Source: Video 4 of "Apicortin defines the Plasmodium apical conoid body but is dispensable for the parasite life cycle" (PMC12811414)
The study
Apicortin carries two domains linked to microtubule binding (a partial TPPP domain and a doublecortin domain). The authors tag it with GFP to find where it lies, and delete its gene to test what it does across the parasite life cycle in mouse and mosquito.

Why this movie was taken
It is part of the sporozoite motility assay. It shows a gene-deletion (ΔPbApicortin) sporozoite isolated from mosquito salivary glands on day 21 after infection, in RPMI medium with 3% bovine serum albumin, between slide and coverslip. Video 3 is the matching WT-GFP control. Single panel, differential interference contrast, 63x objective; no fluorescent marker is shown. The methods state one frame every 1 s for 50 cycles; this file has 30 frames and no printed clock, so its exact timing is unsure. The scale bar is unlabelled; it is probably 5 µm, as in the matching figure. No label marks which end of the cell is apical.

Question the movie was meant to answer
What, if any, movement does a sporozoite without Apicortin show, and what is its shape?

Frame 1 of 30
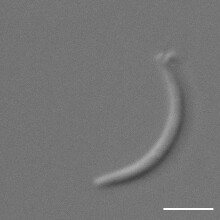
This salivary-gland sporozoite, the form a mosquito injects into skin, has kept the slender crescent shape of its kind without Apicortin: it bends in one smooth arc, with no kink, swelling or rounding. If the bar is 5 µm, it is about 17 to 18 µm long along its curve, as is the wild-type control cell, but it bends more tightly, with a radius near 7.5 µm against about 11 µm. With one cell of each genotype, that difference could be ordinary variation.

In sporozoites generally, a cage of subpellicular microtubules runs back from the apical polar ring beneath the inner membrane complex and helps hold this curve. Between that complex and the plasma membrane, myosin A drives actin filaments rearward. Adhesins such as TRAP, secreted from apical micronemes, couple that force to the substrate, so an activated cell glides forward, usually in circles on glass. Albumin in the medium helps trigger this secretion.

In *Toxoplasma*, the related doublecortin protein stabilises the tubulin fibres of the conoid, and its loss impairs invasion [PMC7048138]. The deletion therefore asks whether *Plasmodium* needs Apicortin for shape or gliding.

The smooth curvature suggests that the cortex is largely intact, though DIC cannot resolve microtubules. One end carries a small irregular clump, which could be shed membrane, gland material or an attachment point; polarity remains unknown. A single frame cannot show whether the cell is gliding, pivoting or stationary.

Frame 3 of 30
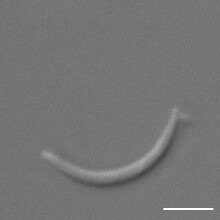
This mutant sporozoite is gliding productively and already circling: it slides along its own crescent, turning about 45° clockwise as displayed, with the free end leading and the rest of the body following nearly the same curved track. Both ends advance by similar amounts, about 6 µm in total if the bar is 5 µm, so neither is anchored; this argues against waving or pivoting on one tip, and passive drift would hardly follow the arc so closely. The actin-myosin motor and its adhesins therefore probably still work without Apicortin.

The second step is longer than the first, roughly 3.7 versus 2.2 µm. That could reflect adhesions gripping and releasing, or uneven frame sampling. At one frame per second, the longer step would exceed the 1 to 2 µm/s average reported on glass [PMC12884444], but the wild-type control takes steps as long in its own movie, so this is not a mutant trait.

The leading end is probably apical, since sporozoites glide apical end first. The clump travels with the rear, so it is not a fixed attachment point as I had allowed; trailing membrane or gland material fits better. The crescent stays smooth under this load.

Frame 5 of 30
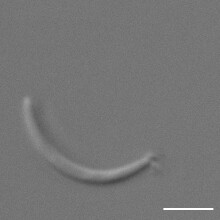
The Apicortin-deficient sporozoite continues the circular glide it was already making. The crescent travels roughly 45° further round a near-circular path, clockwise as displayed, about 90° since frame 1. New body slides through the same bottom stretch of the arc while both tips stay about 7 µm from a common centre (if the bar is 5 µm). This fits rearward adhesin transport along a curved, stiff cell, with the cell's own curvature setting the circle. Wild-type sporozoites mostly circle counterclockwise [PMC12884444], a preference linked to their asymmetric microtubule cage, but the wild-type control in this study also turns clockwise as displayed. The direction therefore gives no sign of a reversal in the mutant, though viewing side and attached surface are unknown.

The glide is uneven: both ends move about 3.7 µm in the first step, then about 2 µm. That slowing probably reflects adhesion turnover, though irregular sampling remains possible. Front and rear slow together, so no lag opens between them. The clump still trails without stopping the cell.

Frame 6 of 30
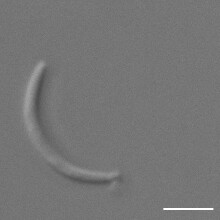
The Apicortin-deficient sporozoite picks up speed again and keeps circling. Both ends advance just under 4 µm (if the bar is 5 µm), the longest step so far and nearly double the last one, and the crescent turns a little over 30° further in the same direction on a circle of roughly 7 µm radius. The front and rear travel almost equally and the straight distance between them barely changes, so nothing stretches and no tail is left behind. If frames are evenly spaced, this probably means adhesions that slowed the cell have released. In wild-type sporozoites, traction peaks collapse just before speed peaks, which has been read as rupture of contacts [PMC12884444]; uneven sampling could also explain this step.

The body keeps its smooth bend at the higher speed, so the cortex seems stiff enough to guide the glide without Apicortin. The clump's short strand points outward from the convex side of the rear tip, as in the earlier frames once the cell's turn is allowed for. It therefore turns with the cell and is probably firmly attached.

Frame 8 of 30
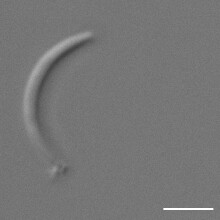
The Apicortin-deficient sporozoite keeps circling without a pause, turning a little under 50° further the same way, about 20° and then 26°. New body slides through the same outer stretch of the arc, so the circle has neither drifted nor widened. The cell therefore probably keeps its grip on the substrate while the motor carries adhesins rearward.

The speed-up was brief: after the nearly 4 µm step, both ends move about 2.5 µm, then slightly over 3 µm (if the bar is 5 µm). Front and rear slow and recover together, and the distance between them stays near 14 µm. That shows a cell too stiff to stretch, but not where the grip lies: in wild-type sporozoites traction is strongest at the rear [PMC12884444], so contacts there could brake the whole crescent. Uneven frame timing is the other explanation. At one frame per second, this is fast, but the wild-type control moves at similar rates.

The rear looks faint mainly because DIC contrast weakens at that orientation, so it is not evidence of thinning. The clump still travels with the rear tip.

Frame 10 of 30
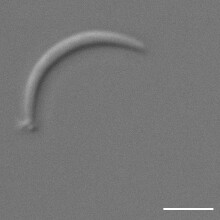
The Apicortin-deficient sporozoite settles into a steadier glide on the same circle. Both ends advance about 2.7 µm in each step (if the bar is 5 µm), and the crescent turns about 20° each time in the same direction. Adhesions probably form near the front and release at the rear at matched rates over this interval, with no sign of the earlier surges. Evenly spaced frames here would look the same, so this does not settle whether those surges came from grip or from sampling.

The sporozoite has now turned about 165° since frame 3, nearly half a circle, and its ends remain about 14 µm apart. Sustained circling without flattening or buckling suggests that neither the motor nor the curved cortex depends strictly on Apicortin, at least in this one cell. The rear half regains clear edges as it rotates, supporting the earlier view that its faintness was optical. The clump's strand still projects from the convex side of the rear tip and does not hold the cell back.

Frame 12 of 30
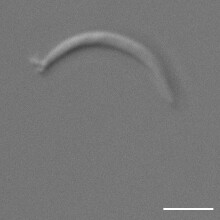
The Apicortin-deficient sporozoite keeps gliding round the same circle, now past a half-turn: it rotates about 21° and then 27°, roughly 210° since frame 3. Both ends move together, about 2.7 µm and then 3.3 µm (if the bar is 5 µm), and stay 13 to 14 µm apart. Front grip and rear release therefore probably remain matched, while the small gain in speed lies within the earlier variation.

The front third looks straighter than the rest as it heads into the downward part of the circle. DIC shading reverses along this stretch and the tip nearly loses contrast, so its true bend cannot be judged here; a tip that probes slightly outside the track before adhering is possible but not shown.

The clump's short strand stays nearly perpendicular to the rear tip as the cell turns, which supports firm attachment. It still causes no visible drag.

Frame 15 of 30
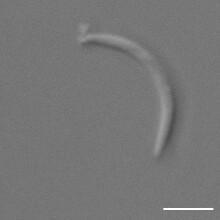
The Apicortin-deficient sporozoite slows but does not stop. Both ends advance only about 1.7 to 2 µm per step (if the bar is 5 µm), against about 2.7 to 3.3 µm before. The crescent turns roughly 15° each time in the same direction, bringing the total to about 255° since frame 3. Front and rear slow together and stay about 14 µm apart, as expected of a stiff crescent, so the movie cannot say whether stronger grip at the rear, stronger grip along the body or a lower motor output slows it. In wild-type sporozoites, slower cells pull with higher peak traction and traction is largest at the rear [PMC12884444], so added grip there is a fair guess. Three similar short steps make a true slowdown more plausible, though uneven frame timing is not excluded. At one frame per second, this is still an ordinary wild-type gliding speed.

The front stays on the same circle of about 7 µm radius, so the straight front third in frame 12 was not the start of a wider path. A slight angle remains at the same part of the circle while new body passes through it, where DIC shading reverses, so it is probably optical rather than a cortical bend. The clump turns with the rear tip, supporting firm attachment.

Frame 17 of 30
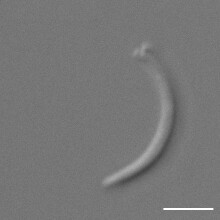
The Apicortin-deficient sporozoite recovers its speed: both ends advance about 2.9 µm, then just over 3 µm (if the bar is 5 µm), and the crescent turns roughly 23° and 25° in the same direction, about 300° since frame 3 and just short of a full turn since frame 1. The earlier slowdown was therefore temporary, with no sign of motor exhaustion or lasting attachment. Adhesion turnover probably set the pace, though uneven sampling could still mimic this.

The front third is straighter than the body behind it. In both steps the bend lies about 5 µm behind the leading tip and moves forward with the cell, so this is probably real uneven curvature; the cell looked the same at this heading in frame 1, which points to a standing feature of its shape rather than a passing flex. In the wild-type control the leading third curves nearly as much as its mid-body, but one cell of each cannot assign this to the deletion. The ends stay about 14 µm apart, and the firmly attached clump turns with the rear.

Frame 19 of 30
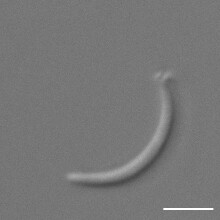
The Apicortin-deficient sporozoite completes its first full circle and slows again. At frame 18 it has turned about 360° since frame 1 and lies less than 1 µm from where it started (if the bar is 5 µm), so it has kept its grip and direction through a whole lap. Both ends advance about 2 µm, then about 1.6 µm, against roughly 3 µm just before, and the crescent turns about 28° further, to roughly 330° since frame 3. Front and rear again slow together and stay about 14 µm apart. The repeated fast and slow phases fit adhesions alternately gripping and releasing, though uneven sampling remains possible; the wild-type control also speeds up and slows down from frame to frame.

The leading third remains a little straighter than mid-body after both steps, at a radius near 10 to 11 µm against about 8 µm, and the crescent closely matches its shape at the same headings in frames 1 and 2. The bend is therefore probably a lasting feature of this cell, with no sign that the front straightens or curves with speed. The clump still turns with the rear tip.

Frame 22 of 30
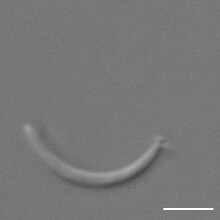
The Apicortin-deficient sporozoite nearly stalls, then resumes gliding on its second lap. Both ends advance only about 1 µm in the first step, the shortest so far, then about 2.7 and 2.9 µm (if the bar is 5 µm). The crescent turns about 9°, 22° and 23° in the same direction, roughly 385° since frame 3 and 430° since frame 1. Front and rear slow and restart together, staying 13 to 14 µm apart. Adhesions probably resisted the motor and then released, though uneven sampling could mimic this. The unchanged length does not tell where they held, because contacts at the rear could brake a stiff crescent without stretching it. The prompt recovery argues against a failing motor, and the wild-type control makes equally short steps.

The front looks fairly straight in the near-stall and first fast step and more curved in the second, but it showed the same bend at these headings one lap earlier, so heading and DIC shading explain the change better than flexing. The clump still turns with the rear tip.

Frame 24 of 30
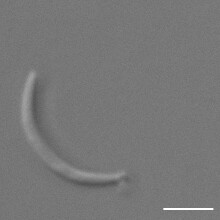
The Apicortin-deficient sporozoite is now well into a second lap, slowing briefly and then speeding up again. Both ends advance about 2 µm, then about 3.3 µm (if the bar is 5 µm), and the crescent turns roughly 16° and 27° in the same direction, about 425° since frame 3. The body keeps sliding through the same stretch of track, so the motor and adhesins probably sustain the cycle of grip and release beyond one circuit. Uneven sampling could still mimic the speed change.

The crescent matches its own outline at these headings in the first lap (frames 5 and 6), rear third included, and the ends stay 13.5 to 14 µm apart. No lasting change in the bend has appeared with a lap of gliding, which fits a stiff cortex. The strand at the rear keeps its outward angle from the convex side of the tip, so it remains firmly attached rather than swinging.

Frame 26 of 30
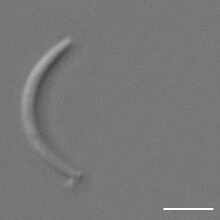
The Apicortin-deficient sporozoite glides on through its second lap at a middling pace. Both ends advance about 2.2 µm, then about 2.5 to 2.7 µm (if the bar is 5 µm), and the crescent turns roughly 18° each time in the same direction, about 460° since frame 3. It is now about 10° past the heading it had in frame 7, so a lap takes roughly 18.5 frames, averaging about 2.5 µm per frame. The second lap lies within 1 µm of the first, and within about 0.3 µm here. The cell has therefore lost neither its track nor its drive, probably because the motor keeps carrying new adhesins rearward as older contacts release.

The outline also matches frame 7 closely, with the same straighter front and rear on either side of the mid-body bend, so the curvature the cortex holds has not visibly changed. The rear fades again at nearly the orientation where it faded in the first lap, supporting a DIC cause. The short strand still follows the rear tip.

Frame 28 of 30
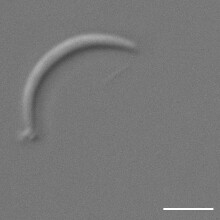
The Apicortin-deficient sporozoite surges and then settles back to its ordinary pace on the same circle. Both ends advance about 4 µm, then about 2.5 µm (if the bar is 5 µm), and the crescent turns roughly 33° and 21° in the same direction, a little over 510° since frame 3. The first step rivals the surge into frame 6. Adhesions may have released together, letting the motor carry the whole body forward, but at one frame per second this would exceed the 1 to 2 µm/s average reported on glass [PMC12884444], so uneven sampling is a serious alternative. The wild-type control makes even longer single steps, above 5 µm, so a surge is not peculiar to the mutant.

The ends stay about 14 µm apart, and the crescent matches its first-lap shape in frames 9 and 10, rear third included, so the surge has not deformed it. The strand stays attached. A faint thread appears inside the circle near the leading tip in the last frame only; it could be shed membrane or drifting material, and its attachment is unclear.

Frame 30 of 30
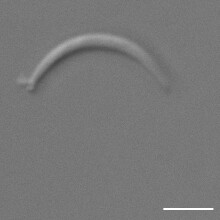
The Apicortin-deficient sporozoite ends the movie still gliding, at a steady pace with no sign of tiring. Both ends advance about 2.3 to 2.8 µm per step (if the bar is 5 µm) and stay about 14 µm apart. The crescent turns roughly 20° and 22° in the same direction, about 555° since frame 3, or one and a half laps, and about 600° since frame 1. New adhesions at the front and release at the rear therefore probably remain matched.

The front looks straighter where it heads down the circle, nearly the same place as in frame 12, so DIC shading probably contributes. The body otherwise repeats its first-lap shape, so a lap and a half of gliding has left the crescent's bend unchanged as far as DIC can show. The strand still turns with the rear tip, whereas the faint thread of frame 28 has gone, which favours drifting material.

This cell shows that a crescent shape and sustained circular gliding are possible without Apicortin. It cannot show what fraction of mutants glide, whether their speed matches wild type, or whether they invade normally.

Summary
The ΔPbApicortin sporozoite is a motile crescent that glides along its own curve. In sporozoites generally, myosin A drives actin filaments rearward beneath the plasma membrane, TRAP-family adhesins pass the force to the substrate, and microtubules beneath the inner membrane complex help hold the bend that sets the circle.

This cell was circling from the first frames and kept turning clockwise, as displayed, on a circle of about 7.4 µm radius (if the bar is 5 µm). It completed a lap near frame 18 and finished roughly 600° of turning by frame 30 (29 s if frames are 1 s apart). It averaged about 2.7 µm per frame, with fast steps into frames 3, 4, 6 and 27, slower phases near frames 13–15 and 18–19, and a near-stall into frame 20. Each slow phase ended in recovery, probably as adhesions gripped and released. The ends stayed about 13–14.5 µm apart, and the crescent repeated nearly the same outline at the same headings on both laps, so no clear flexing was resolved. A short strand stayed fixed to the convex side of the rear tip throughout without visibly slowing the cell; it is absent from the control cell and its identity is a guess.

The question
Without Apicortin, this sporozoite shows sustained circular gliding and keeps a slender crescent shape. For this one cell the answer is clear: it circles from frame 1, completes a lap near frame 18, and is two-thirds through a second by frame 30. Both ends travel together, which rules out waving or pivoting on one tip, and the second lap follows the first to within 1 µm, which argues against drift. The wild-type control cell glides in the same displayed direction, with a similar mean step (about 2.7 µm per frame) and similar unevenness.

For the mutant as a population, the movie answers only partly. It cannot give the fraction that glide, and one cell of each genotype, with uncertain timing and scale, prevents a firm speed comparison. Normal outline does not prove normal microtubules, and invasion is not tested.

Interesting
1. The mutant cell is as long as the control cell (about 17–18 µm along the curve if both bars are 5 µm) but more tightly bent, circling at about 7.4 against 11 µm radius. Microtubule number and length affect sporozoite curvature [PMC6669926], so a subtle effect on the cage is possible, but ordinary variation is as likely. The difference between these two cells is sure, its cause a guess. Measuring curvature and gliding radius in many mutants and controls, with tubulin staining, would test it.

2. The cell changed pace repeatedly, with front and rear slowing together (frames 13–15, 18–20). In wild type, traction is strongest at the rear and its collapse precedes speed peaks [PMC12884444], so rear contacts could brake the whole stiff crescent; constant length does not exclude this. The control shows steps from about 0.9 to above 5 µm, so the unevenness is either normal or due to irregular frames. Timestamped traction or interference reflection imaging of both genotypes would decide.

3. Mutant and control both turned clockwise as displayed, whereas wild-type sporozoites mostly circle counterclockwise [PMC12884444]. The shared direction gives no sign that losing Apicortin reverses handedness, and both may simply be seen from the other side or attached to the coverslip. Handedness is linked to the asymmetric microtubule cage, so scoring many cells of each genotype with known viewing side and attached surface would settle it.

